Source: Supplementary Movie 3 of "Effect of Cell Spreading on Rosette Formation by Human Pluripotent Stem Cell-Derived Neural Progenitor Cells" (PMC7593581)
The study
The authors turn human pluripotent stem cells into a dense, polarized sheet of neural progenitor cells over 10 days, cut the sheet with a roller tool into small pieces of similar size, and replate these on Geltrex, an extracellular matrix coating. They study how the replated colonies form rosettes, groups of cells arranged radially around a central lumen.

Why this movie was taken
To look at cell behaviour in a replated colony at higher resolution. It shows one whole colony from the 1196a human induced pluripotent stem cell line, in the control condition, stably expressing Lifeact-GFP, which labels F-actin. The display appears inverted, so darker means more signal. Imaging began about 5 h after cutting and replating, with a frame every 5 min; the printed clock (h:min) runs from 00:00 to 03:15. The scale bar is probably 150 µm, as in the matching figure panel; the movie caption does not say.

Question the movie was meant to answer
What do the colony as a whole, its edge and its interior do over these hours, and how does the actin signal change?

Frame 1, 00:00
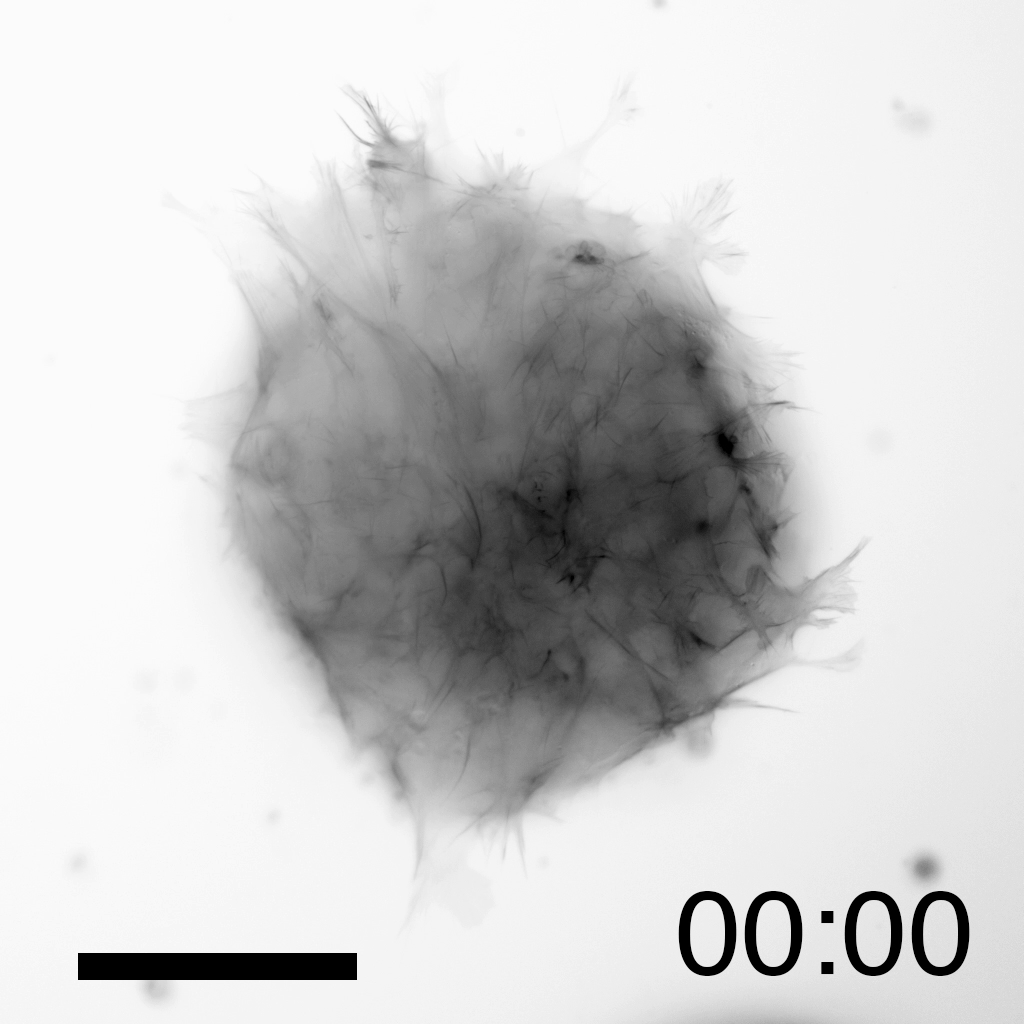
This colony is a fragment of a neural progenitor sheet, an epithelium whose cells normally hold an apical-basal polarity: actin and myosin gather at apical junctions, while integrins anchor basal surfaces to matrix. Cutting breaks that sheet and exposes free edges. On Geltrex, the cells must re-adhere, spread and re-establish polarity; in rosettes generally, apical constriction draws cells around a shared lumen. Lifeact-GFP reports where F-actin is concentrated, so the movie can ask how edge motility and contractility relate to interior reorganization.

About 5 h after replating, the fragment has attached, spans a little over 300 µm if the scale bar is 150 µm, and is probably pulling on its substrate. Edge cells push out fan-shaped protrusions ribbed with actin bundles, most clearly at a few corners, and between these the margin is drawn into straight or slightly concave stretches lined with actin, which suggests tension between adhesion points. Inside, short actin bundles run in many directions, probably basal fibres and protrusions of cells crawling on the matrix, with a few dense foci near one flank and the centre. No ring of cells around a clear lumen is visible. The denser signal over one half probably reflects thicker, piled-up tissue as much as more actin per cell, since out-of-focus light adds up here.

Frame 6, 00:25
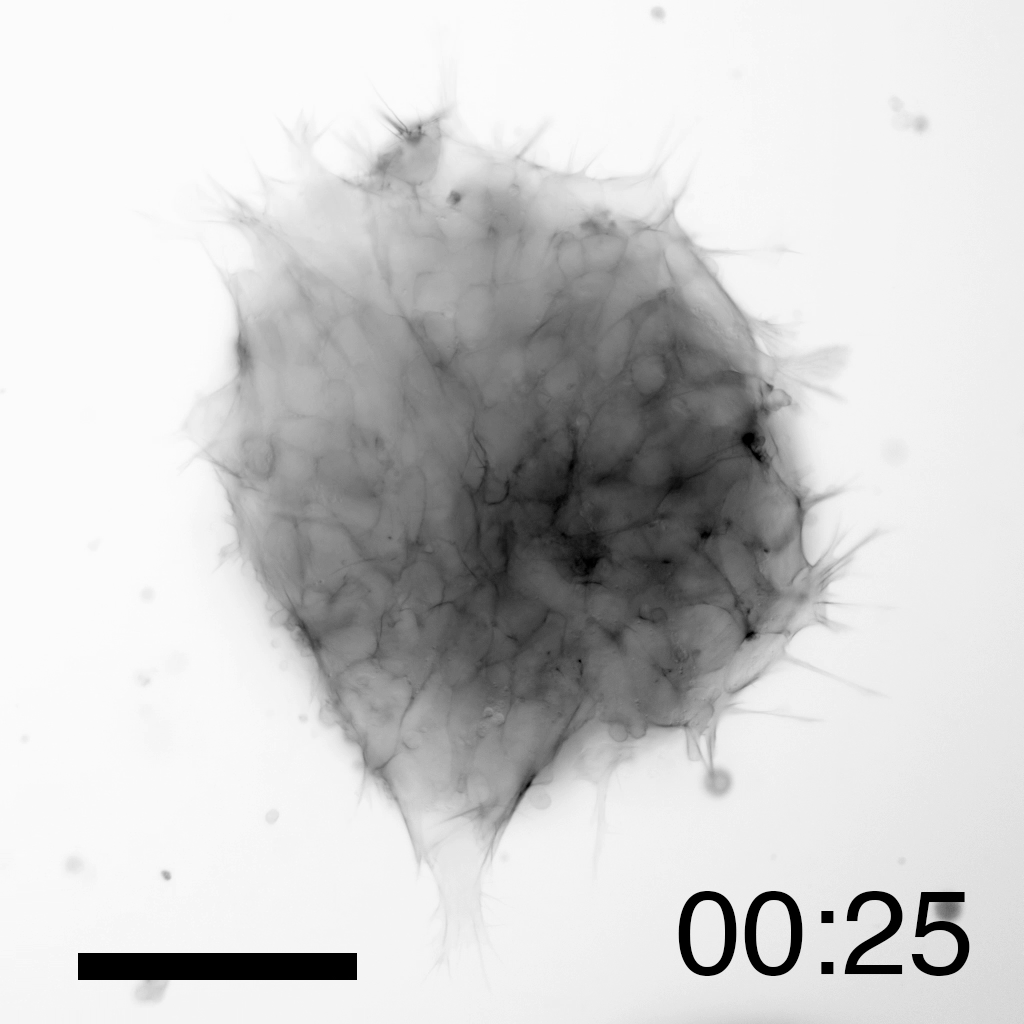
The edge cells cycle through protrusion and retraction while the margin between their anchor points draws taut. At the lower right corner, broad fans narrow over 25 min, and one ends as a single thin strand, probably a retraction fibre still stuck to matrix. A faint fan on the adjoining lower margin appears and thins to a thread within about 10 min, so individual protrusions are short-lived. Yet the top and upper right margins have moved outward modestly, with thin lamella bridging between spikes in concave arcs. At the bottom, two actin-lined edges converge on a tip that pushes a fan onto the matrix, consistent with actomyosin tension balanced by local adhesion.

Inside, the scattered straight bundles become less conspicuous and rounded or polygonal cell outlines emerge, suggesting more cortical and junctional actin, although a focus shift off the basal surface could contribute. The central and flank foci persist, but no lumen is evident.

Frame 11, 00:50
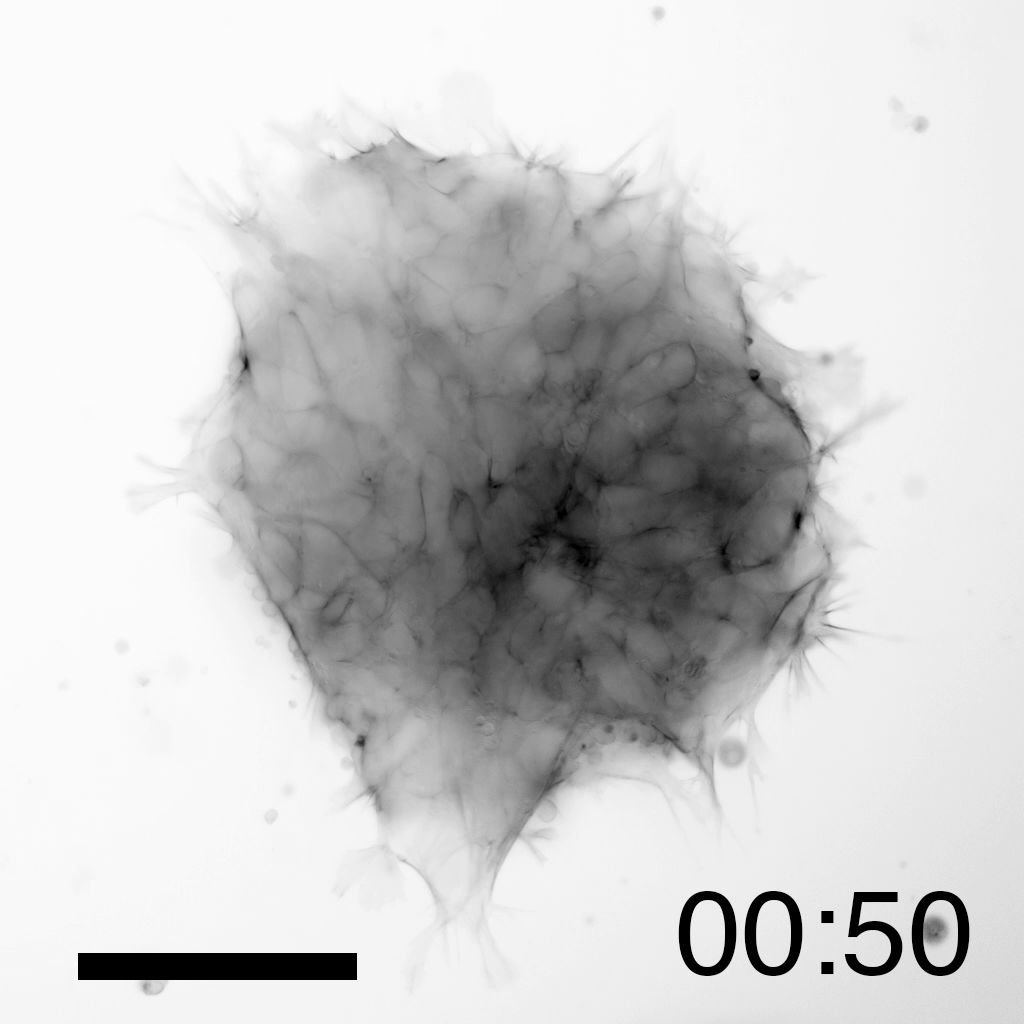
The colony is reorganizing actin in two places while its edge keeps exploring the matrix. Along the right flank, the compact focus that had held its place since 00:00 disperses by 00:30, and by 00:35 a beaded, curved band lines that stretch, most prominent at 00:40–00:50. It is probably an actomyosin cable carrying tension along the free edge, although the movie shows only its actin. Beside it, a fan lengthens by 00:30 and then withdraws, whereas the formerly taut upper right margin gains spikes bridged by thin lamella and advances. The bottom tip divides into separate prongs with a new side fan, and a concave arc forms between it and the lower right corner, as expected when cells pull between adhesions.

Centrally, the separate strands and foci that were already dense near the middle draw together into one actin patch by 00:45, with some neighbouring cells elongated toward it. This could be early apical clustering, but a cell-sized outline there lasts only briefly and no lumen is visible.

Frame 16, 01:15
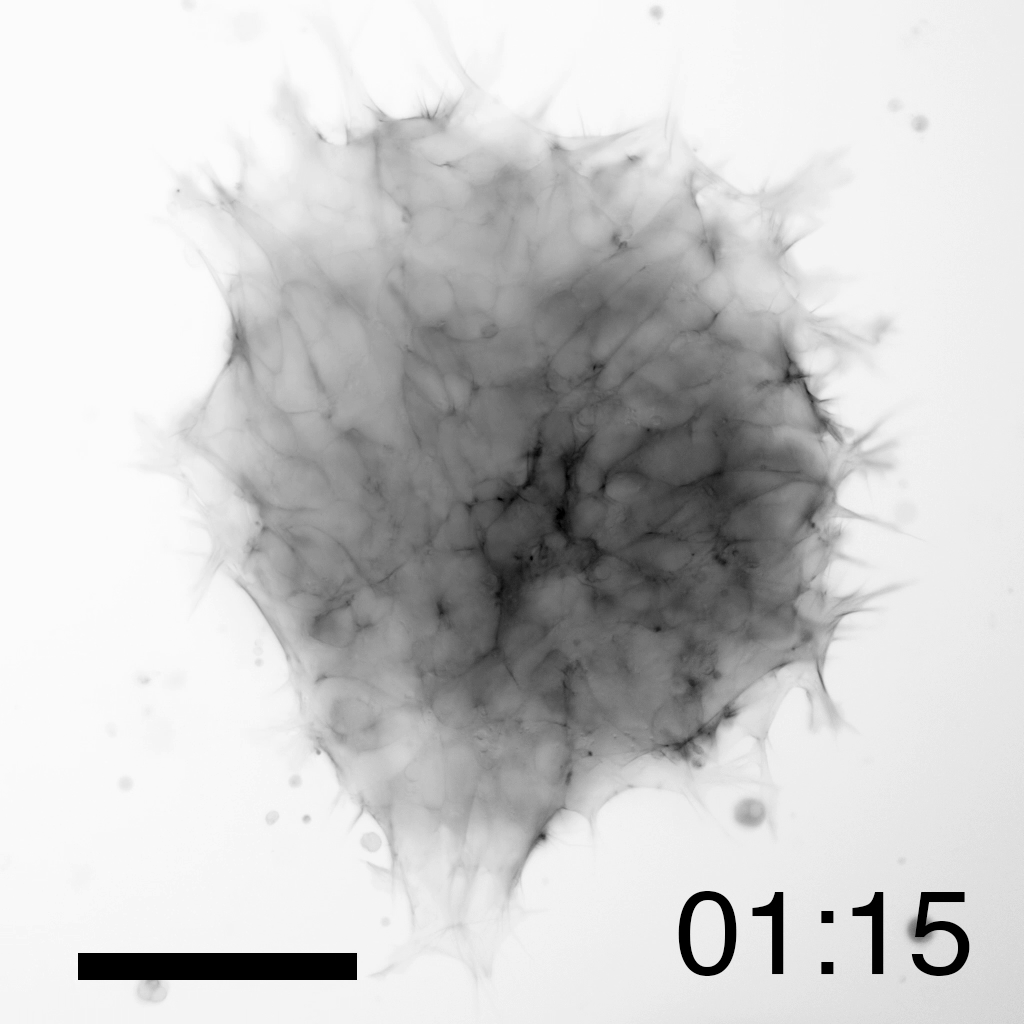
The colony is spreading over the matrix while actin in its interior gathers into longer-lived clusters. Along the top and upper right, cells carry the margin outward behind spikes bridged by thin lamella. At the lower right corner, many short spikes give way to a few longer prongs, with a concave web between two of them by 01:10, suggesting that only some protrusions form lasting adhesions. The right-flank cable holds until about 01:00, then breaks into shorter, spiky segments, so this actin band was transient and does not act as a stable purse string; protrusion may have resumed there as local tension fell, though nothing here measures tension.

In the centre, the patch resolves by 01:00 into a thick, branched actin strand that persists to 01:15, with cell outlines converging on it. Just beside the strand, toward the right flank, a small pale oval about 20 µm long stands out by 01:10–01:15, the size of a single cell outline. Below and to the left of the strand, cells arrange around a small actin focus that becomes clear by 01:10. Both actin clusters could be apical surfaces gathering before rosette formation, but no open lumen is visible, and actin alone cannot establish apical identity.

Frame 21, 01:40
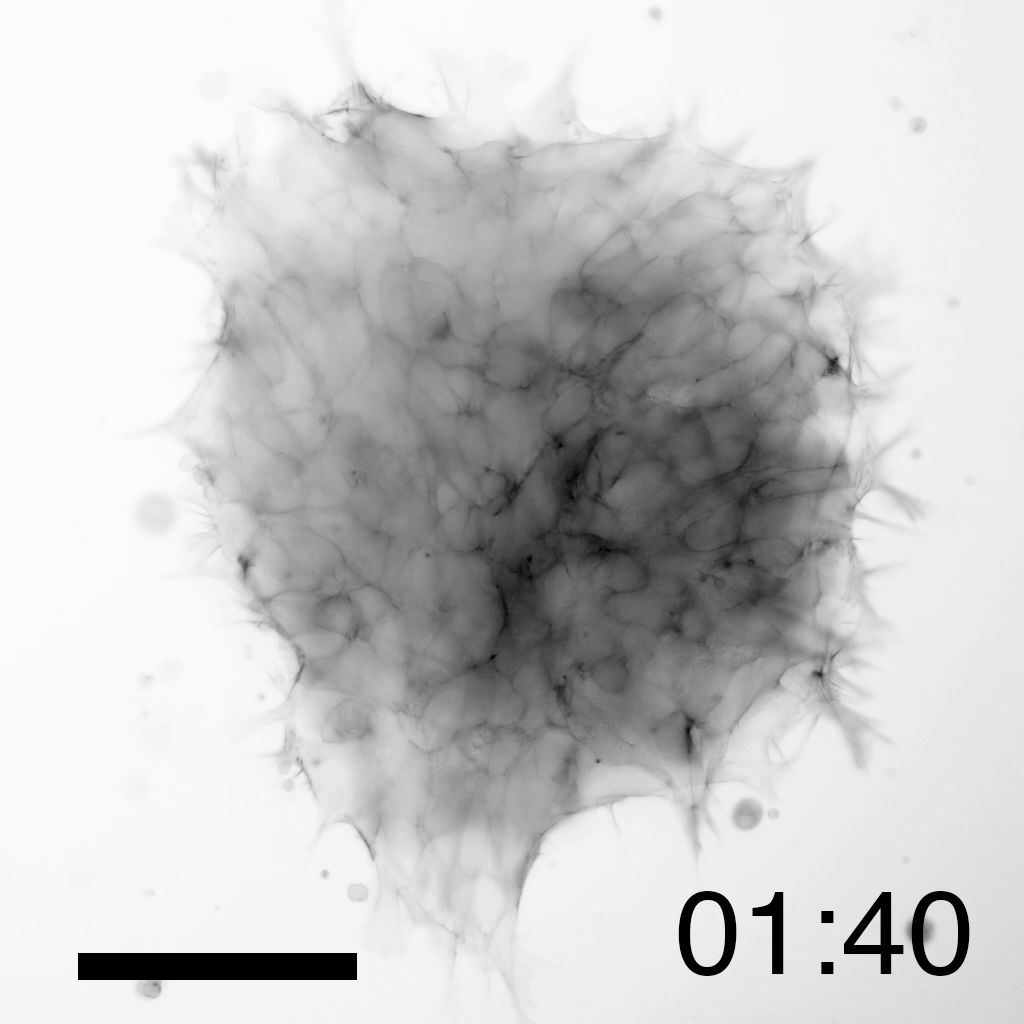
The colony keeps spreading, and cell bodies now follow where thin lamella led. At the upper right, cell outlines fill a margin that was mostly bare lamella at 01:15, and the right flank has moved outward. The remains of the cable there gather by 01:25 into a compact actin focus, which loosens by 01:30–01:35 and is compact again at 01:40, with protrusions extending beyond it, consistent with repeated local contraction. The lower margin also reshapes as if under tension: two small concave arcs merge into one broad arc as a minor attachment is lost, while actin condenses into a strand feeding a new prong. The previously taut lower left edge becomes spiky.

The central strand thickens at 01:20, then splits by 01:30–01:35 into shorter strands. Beside it, the pale oval seen at 01:15 enlarges from about 20 to 35 µm, its inner end staying close to the actin strands; a cell spreading out or a growing fluid space could both do this. The small lower-left focus fades, although cells there keep a rounded grouping with a curved actin border. Apical clustering remains possible, but actin is still being redistributed among cells, and no lasting lumen is evident.

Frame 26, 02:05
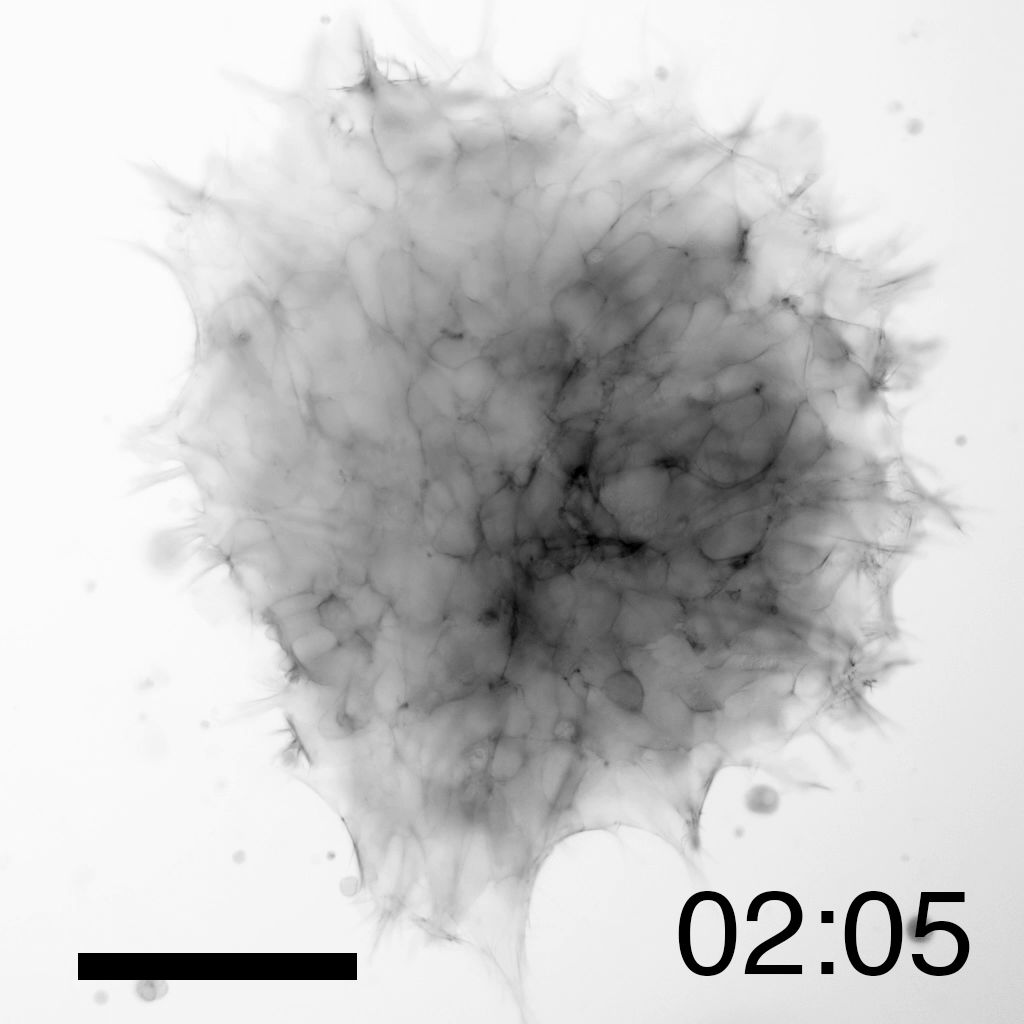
The colony now spreads by filling in between its anchors, and actin along its edge keeps relocating. The lower prong stays attached for the full 25 min while the strand feeding it fades by about 01:50. Between this prong and the lower right corner, thin lamella joins into a continuous sheet by 01:55, which then sprouts small spikes. From that corner, blurred, roughly parallel bundles run inward from about 01:45 and are still there at 02:05, probably linking adhesion at the corner to cells behind. The right flank and upper right margin also advance, and the upper left margin draws into a new concave arc between protrusions. The compact right-flank focus stretches along the edge at 01:45–01:50 and breaks up by 01:55, so it was not a stable anchor.

In the centre, actin strands regroup along the left and lower sides of the pale oval, which keeps enlarging, from about 35 to 45 µm. It is now clearly larger than most outlines around it, so a spreading cell, overlapping cells or a fluid space all remain possible. The lower strand thickens from 01:55, consistent with contractile or apical actin gathering among neighbours. The rounded lower-left grouping is no longer distinct, and its curved border has straightened, which weakens my suggestion of a nascent rosette there.

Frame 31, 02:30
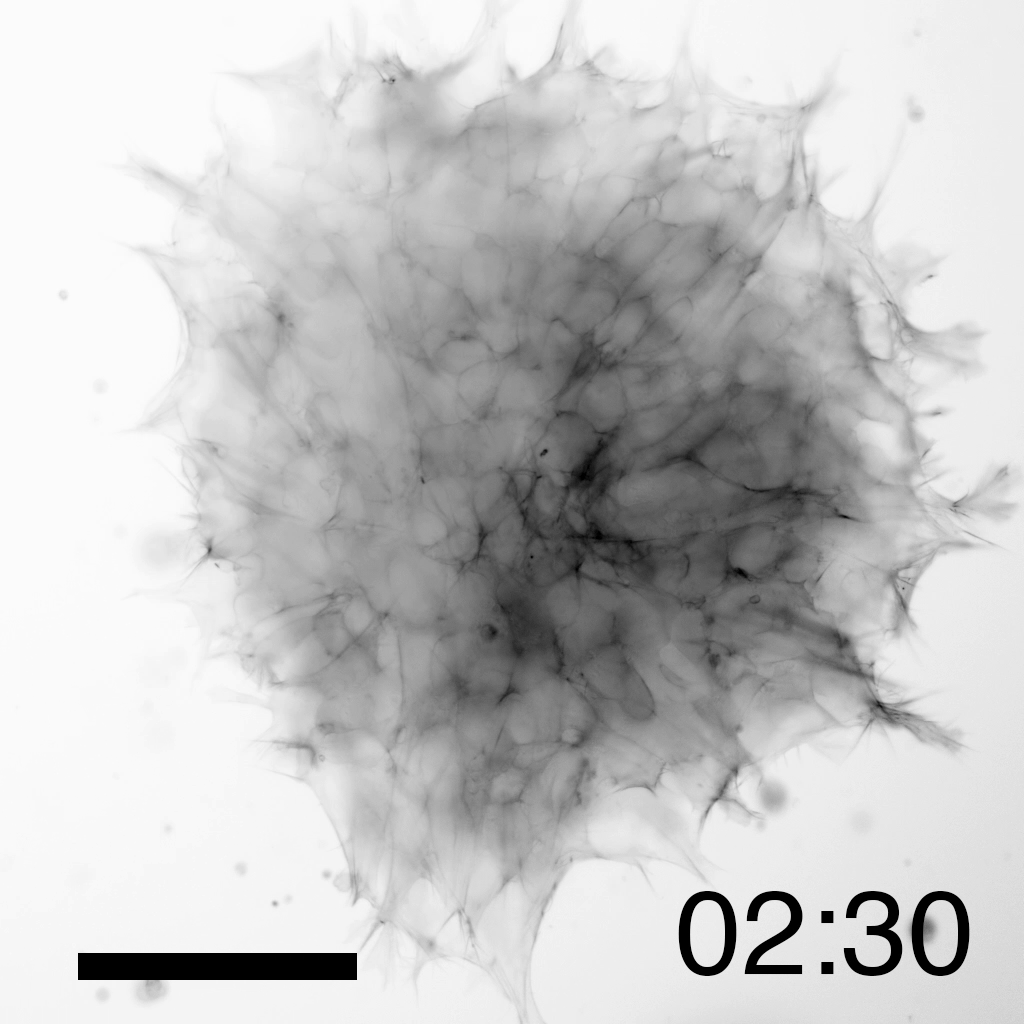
The colony is concentrating actin at a few selected attachments as it spreads, probably pulling on them harder, and some interior cells stretch. At the lower right corner, scattered spikes merge by 02:10–02:15 into a forked fan, which narrows to a dense actin prong by 02:30. The parallel bundles running inward behind it become sharper and darker from 02:10–02:15, probably linking adhesion there to contractile actin in the cells behind. Lamella advances between this corner and the lower prong and partly fills the arc beyond. The right flank also extends, while the top and upper right margins form concave arcs between longer spikes.

Inside, the pale oval lengthens toward the right flank to about 70 µm beside a long actin strand visible by 02:20. That elongation suits stretching toward the advancing edge, but it does not tell a cell from a fluid space. Near the lower margin, a rounded, Lifeact-rich cell also elongates from about 02:20. The thick lower central strand breaks into finer strands by 02:30, while actin stays concentrated at the oval's inner end. Central clustering thus persists regionally, though individual strands turn over, and no ring of cells around a lumen is evident.

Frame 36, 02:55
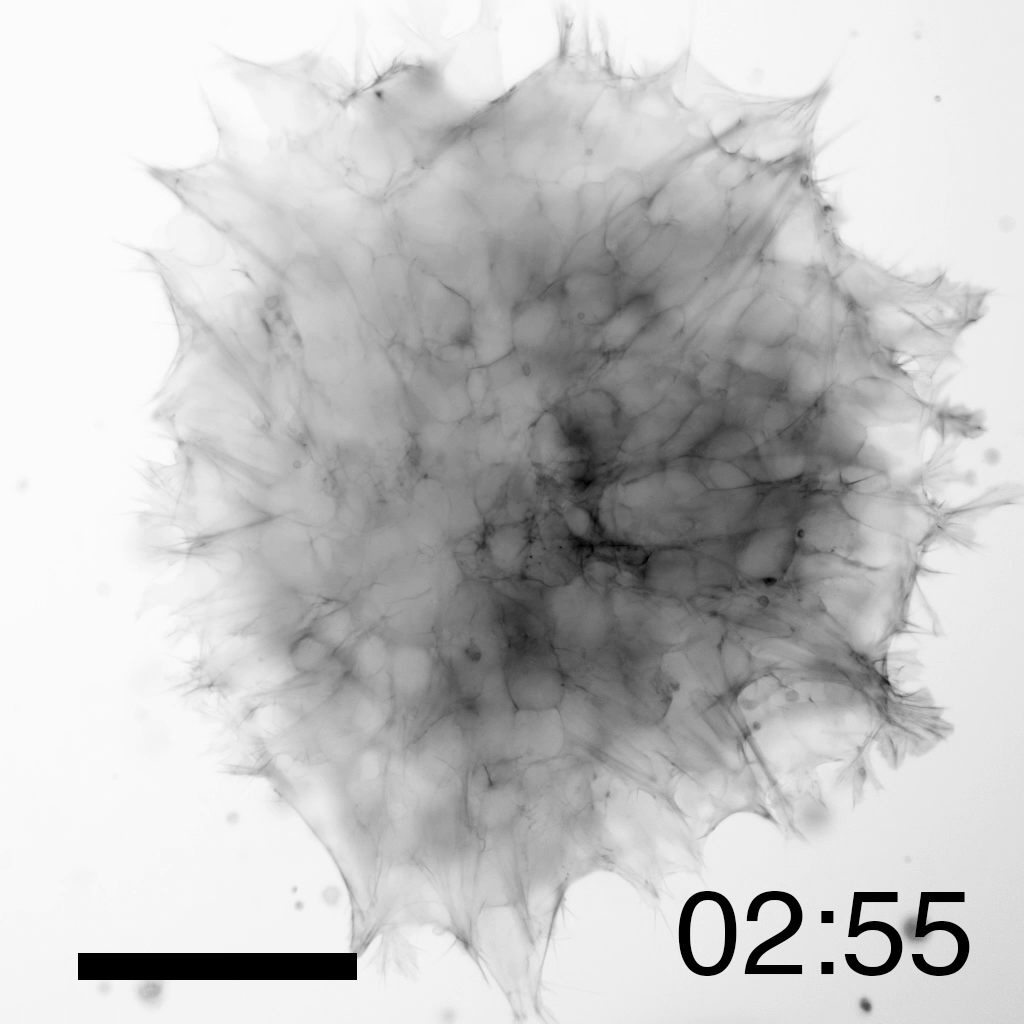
The colony is renewing protrusions at an attachment it appears to retain. At the lower right corner, the forked prong collapses by 02:40 into a compact actin focus with thin spikes, then spreads again into a ribbed fan by 02:55. The bundles behind it persist throughout, suggesting that contraction and protrusion alternate at one adhesion site. The lower prong extends outward, with near-parallel bundles reaching its tip by 02:50. Between the two, lamella holds a taut concave edge at 02:45, sprouts a protrusion at 02:50 and then pushes out, while a curved actin border marks the thicker tissue behind it. The left margin also advances modestly, but at the upper right a spike and its web are lost as a neighbouring fan grows, so spreading includes local retreats.

Centrally, actin stays dense at the oval's inner end and thickens along its lower side. The oval, a bounded profile that has enlarged since about 01:10, now measures roughly 80 by 45 µm, several times the length of most neighbouring outlines. A single stretched cell is therefore less convincing than before; overlapping cells or a fluid space are alternatives, and no ring of cells with apical actin surrounds it. The Lifeact-rich elongated cell near the lower margin is no longer distinct.

